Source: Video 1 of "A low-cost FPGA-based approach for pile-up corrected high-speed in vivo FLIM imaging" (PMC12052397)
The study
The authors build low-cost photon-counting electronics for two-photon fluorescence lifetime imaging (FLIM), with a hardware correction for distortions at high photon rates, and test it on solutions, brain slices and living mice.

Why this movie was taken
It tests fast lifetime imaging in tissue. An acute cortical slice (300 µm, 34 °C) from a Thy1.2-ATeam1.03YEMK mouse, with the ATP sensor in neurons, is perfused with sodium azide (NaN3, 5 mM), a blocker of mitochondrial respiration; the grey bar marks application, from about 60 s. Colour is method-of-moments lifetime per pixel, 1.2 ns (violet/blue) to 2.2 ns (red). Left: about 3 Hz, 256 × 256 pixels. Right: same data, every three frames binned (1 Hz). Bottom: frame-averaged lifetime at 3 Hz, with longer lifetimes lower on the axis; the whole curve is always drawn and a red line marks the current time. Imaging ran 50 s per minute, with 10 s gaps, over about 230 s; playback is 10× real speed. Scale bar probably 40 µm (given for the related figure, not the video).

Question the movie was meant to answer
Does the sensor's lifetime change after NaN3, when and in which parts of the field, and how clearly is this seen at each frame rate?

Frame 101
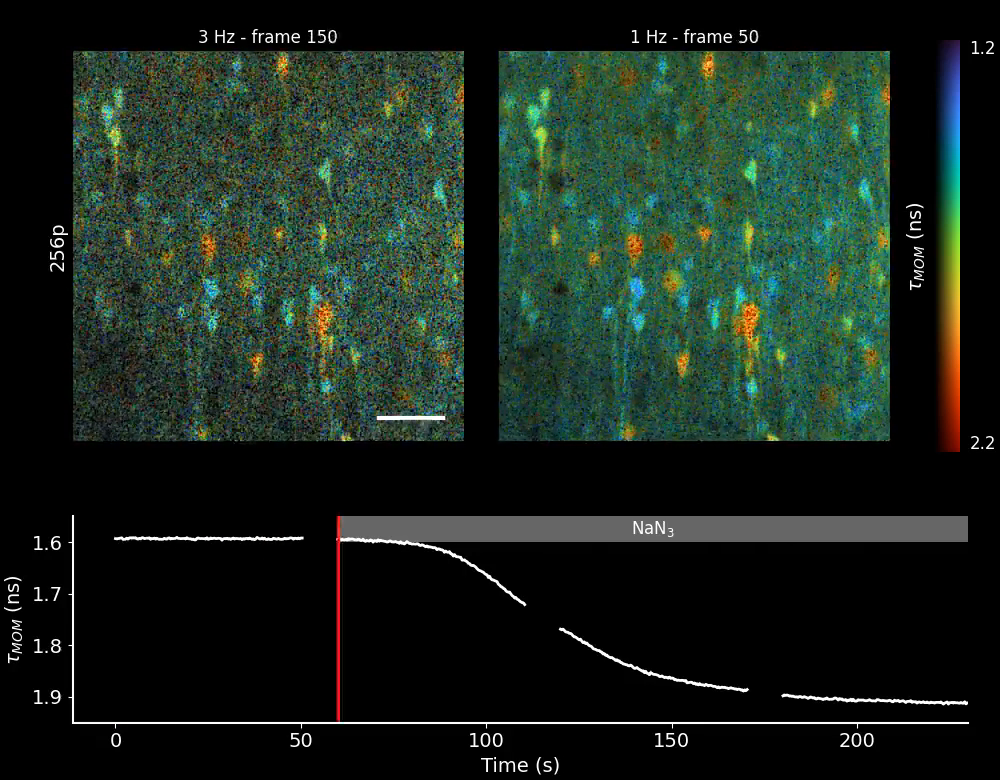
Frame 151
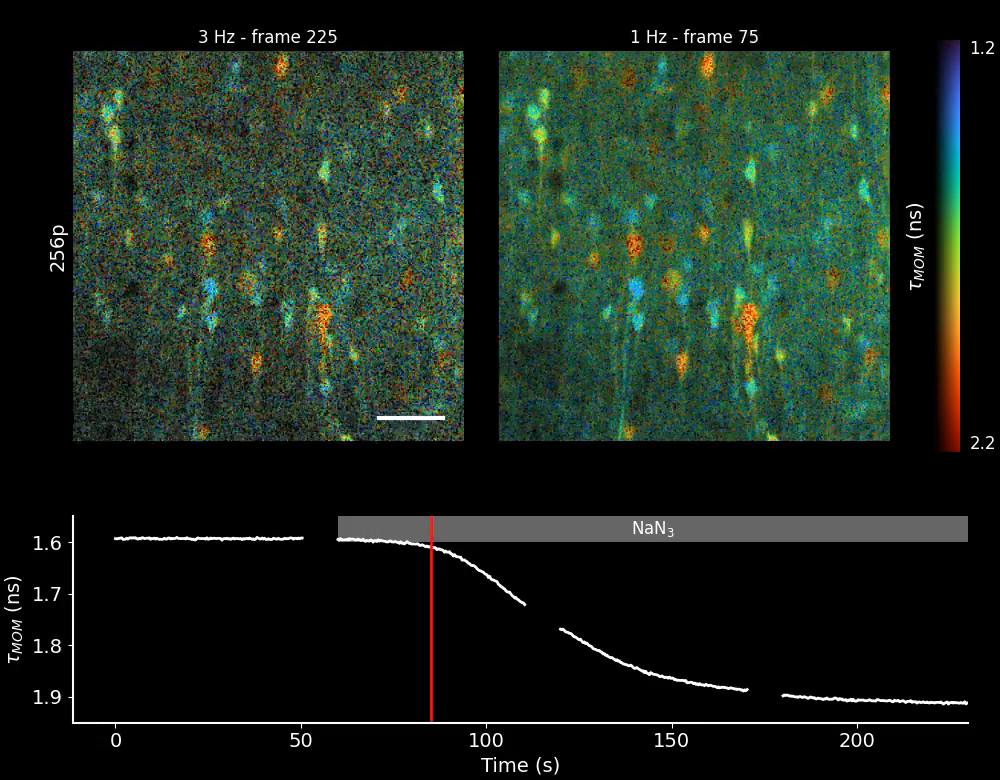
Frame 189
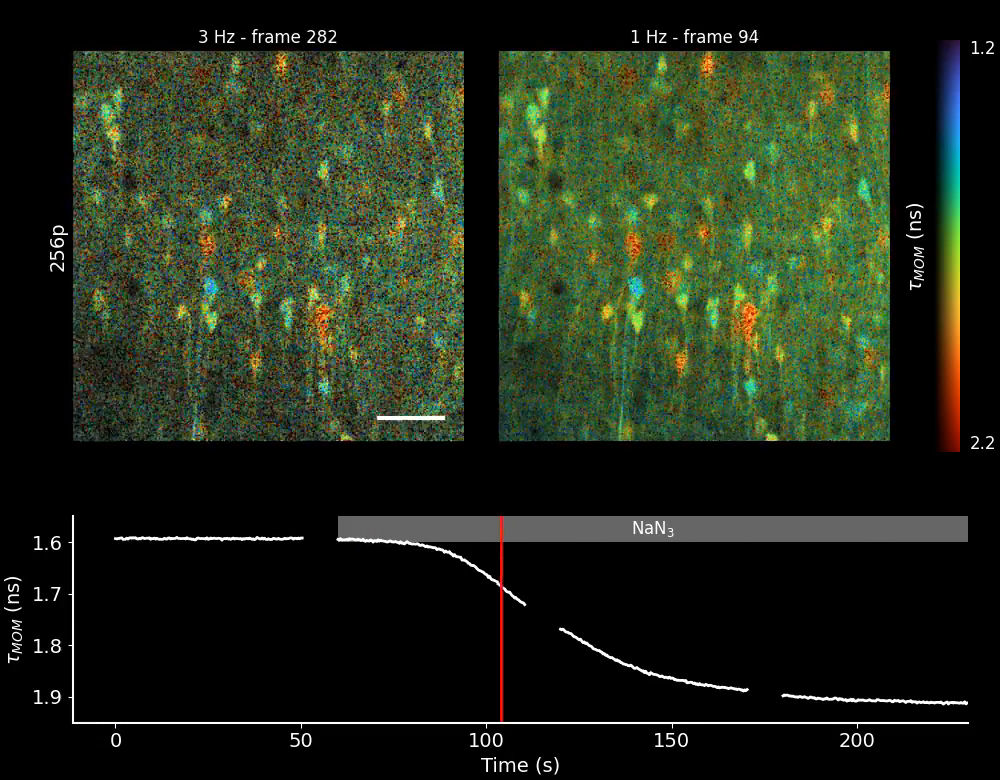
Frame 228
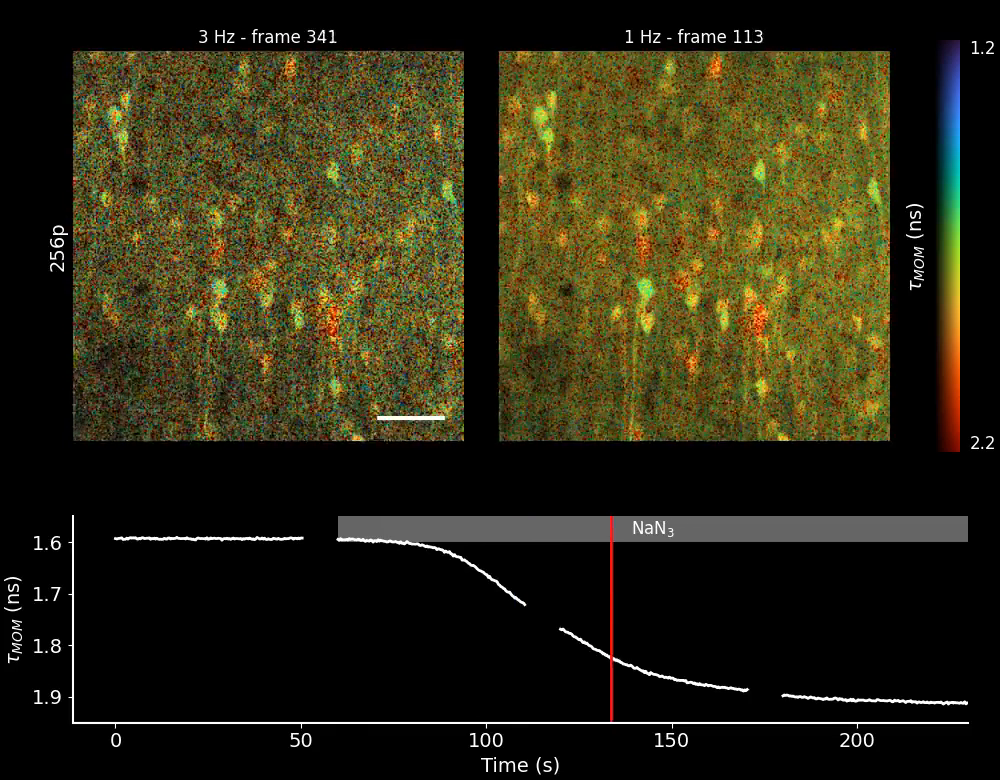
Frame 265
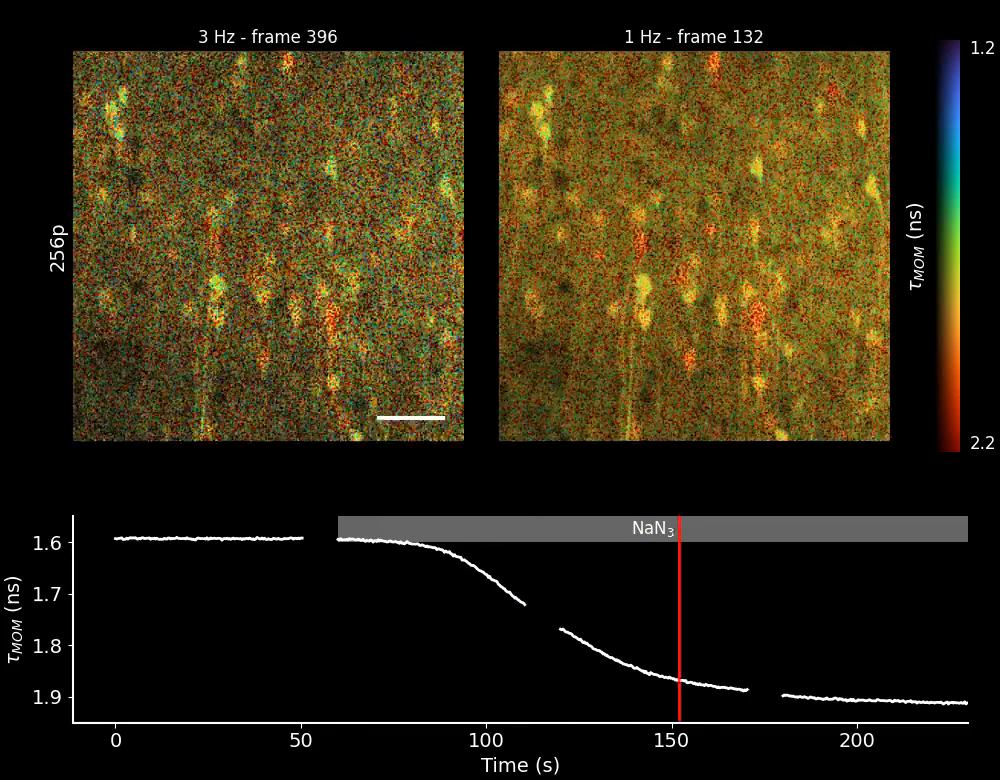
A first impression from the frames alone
Touching neurons lose ATP about 25 s apart, and each falls faster than the field average. Frames: the lower soma lengthens mostly between frames 161 and 183 (about 90-101 s). The upper one, in contact with it, stays short through frame 206 (about 122 s) and lengthens mainly over frames 218-252. Several leading somata make most of their visible change in roughly 10-20 s, whereas the field average takes over a minute. Knowledge: phosphocreatine can clamp ATP until it is spent, so cells can fail one after another with threshold-like kinetics. Inference: the smooth average may hide many short single-cell collapses spread in time, and the delay may measure each cell's reserve divided by its demand. Drug arrival is an unlikely cause for cells in contact.

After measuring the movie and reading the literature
Some adjacent neurons lose ATP seconds apart
After azide blocks mitochondria in one mouse brain slice, one pair of adjacent neurons shows its ATP-sensor change 22 to 29 seconds apart, the widest or nearly the widest split among 24 close pairs (half of which differ by about 5 seconds or less), and the cells' changes are less abrupt than they look by eye.

Azide stops mitochondrial respiration, and the paper plots one smooth ATP-sensor curve for the whole field. I asked whether neighbouring neurons follow it.

First, what could not be tested. This is one slice and one azide application; Video 2 is the same recording. Nothing here measures energy stores, pump load, depolarisation, pH or cell type. The cause is inferred.

The timing difference is real. Decoded lifetimes reproduce the plotted mean closely. The lower of two adjacent somata reaches half its change at 102 s and the upper at 131 s, or 107 and 129 s by logistic fit. Before the recording gap and the drift the lower has made 59% of its change, the upper 15%. The order holds in all four panels.

But the pair is an extreme. Of 24 close pairs, 8 differ by 15 s or more, 5 by 20 s, and only this one by 25 s; the median is 5.5 s. By logistic fit none reaches 25 s. What generalises within this slice is broader scatter: 33 of 46 responding somata have half-times outside the range of 100 neuropil spots of equal size, 25 of 46 on a pre-gap measure. The control is imperfect, because each neuropil spot averages processes from many cells. I found no gradient or clustering, though soma timing follows its own surroundings weakly (rho 0.31, p=0.039). Diffusion across about 20 µm takes far less than 20 s (established physics), so delivery is unlikely for this pair.

The claim of abrupt collapse mostly fails. No soma of 46 makes over half its change within 10 s, and 22 do within 20 s. About a third are as slow as the field or slower, including the lower cell of the pair (65 against 63 s). Peak slopes exceed the field's in all 46, but small neuropil spots show the same bias. Aligning somata narrows their mean only from 63 to 51 s. Mixed neuropil light could hide steeper curves; subtraction helps the upper cell but not clearly the lower.

My explanation is a cell-by-cell balance of reserve and demand, about 55% likely; calibration and individual depolarisation remain open. The paper shows only averages, stills and baseline images. The nearest opened work reports the lag and decline in optic nerve with this sensor and azide dose, and switch-like, heterogeneous ATP failure in cultured neurons under glutamate. What is left is a tissue case of that known heterogeneity. Repeated reversible azide on the same cells would show whether the order belongs to the cells.

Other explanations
1. Uneven azide arrival or depth. For: depth unknown; weak soma-to-ring correlation (rho 0.31). Against: diffusion over 10-20 µm takes well under a few seconds (established physics); neuropil tiles lie within 115.5-122.9 s; no clustering. But neuropil ROIs average processes of many cells, so their synchrony is not a clean test of arrival. About 8% for this pair.
2. Sensor calibration, pH or chloride differences read as ATP. For: no calibration or dead sensor; 14 of 60 peaks barely respond; end lifetimes of the pair differ by 0.02 ns. Against: the pair starts and ends at similar lifetimes; PMC5415357 calls the sensor almost insensitive to physiological pH. About 15%. Untested.
3. Cell-by-cell depolarisation or spreading depolarisation speeding ATP use. For: field brightens from about 94 s and drifts. Against: no wave in timing. About 15%; overlaps with the demand idea. Untested.
4. Drift, focus, encoding or analysis. Against: order and delay seen in four panels and three ROI sizes, before drift. About 4% for the order; the size varies with method (20-31 s).
5. Picking the extreme. The pair is real but is 1 of 24 close pairs at 25 s or more; this explains why it stands out, not the wider soma spread.

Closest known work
Nearest in preparation: PMC5415357 (opened at passages). Same Thy1.2-ATeam1.03YEMK approach and 5 mM azide, optic nerve; lag of about 2-3 min, then decline. Same: drug, sensor, lag then fall. Different: nerve-level axonal signal; no comparison of neighbouring cells in the passages read.
Nearest in idea: PMC4740490 (opened at passages). ATP in single cultured cerebellar neurons under glutamate, cell-to-cell heterogeneity modelled, switch-like ATP collapse predicted. Different: insult, culture, no tissue neighbours.
PMC7186936 (opened at passages): ATeam calibration in organotypic slices; no single-cell azide order in the passages.
PMC6110572 (opened at passages): ATP sensor screen in individual cells; not neurons in tissue.
PMC7704050 (not opened; search opening only): optic nerve ATP under energy deprivation.
Left as new: unordered timing among 46 somata of one cortical slice under azide, including an adjacent pair 22-29 s apart. Ten searches found no such report, but they cover titles and abstracts of open papers only.

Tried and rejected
- Noise as source of the spread: rejected (soma SD 8.1 against 2.0 s; split-half rho 0.99).
- Drift or gap: rejected for the pair (0.59 against 0.15 before the gap); for others, model-free half-times are blurred by the gap, so the pre-gap fraction was also used (25 of 46 outside neuropil range).
- "All 46 steeper than the field": dropped as evidence, because matched neuropil ROIs also look steeper than the field.
- "Most change in 10-20 s": 0 of 46 at 10 s, 22 of 46 at 20 s.
- "Mean is a sum of steep curves": alignment narrows 63 to only 51 s.
- Spatial gradient or clustering: none found in one small field; depth not testable.
- My earlier wording that neuropil is synchronous: withdrawn, since each neuropil spot averages many processes.
- Video 2 as a replicate: rejected, same recording.
- Absolute ATP: not calculated, no calibration.

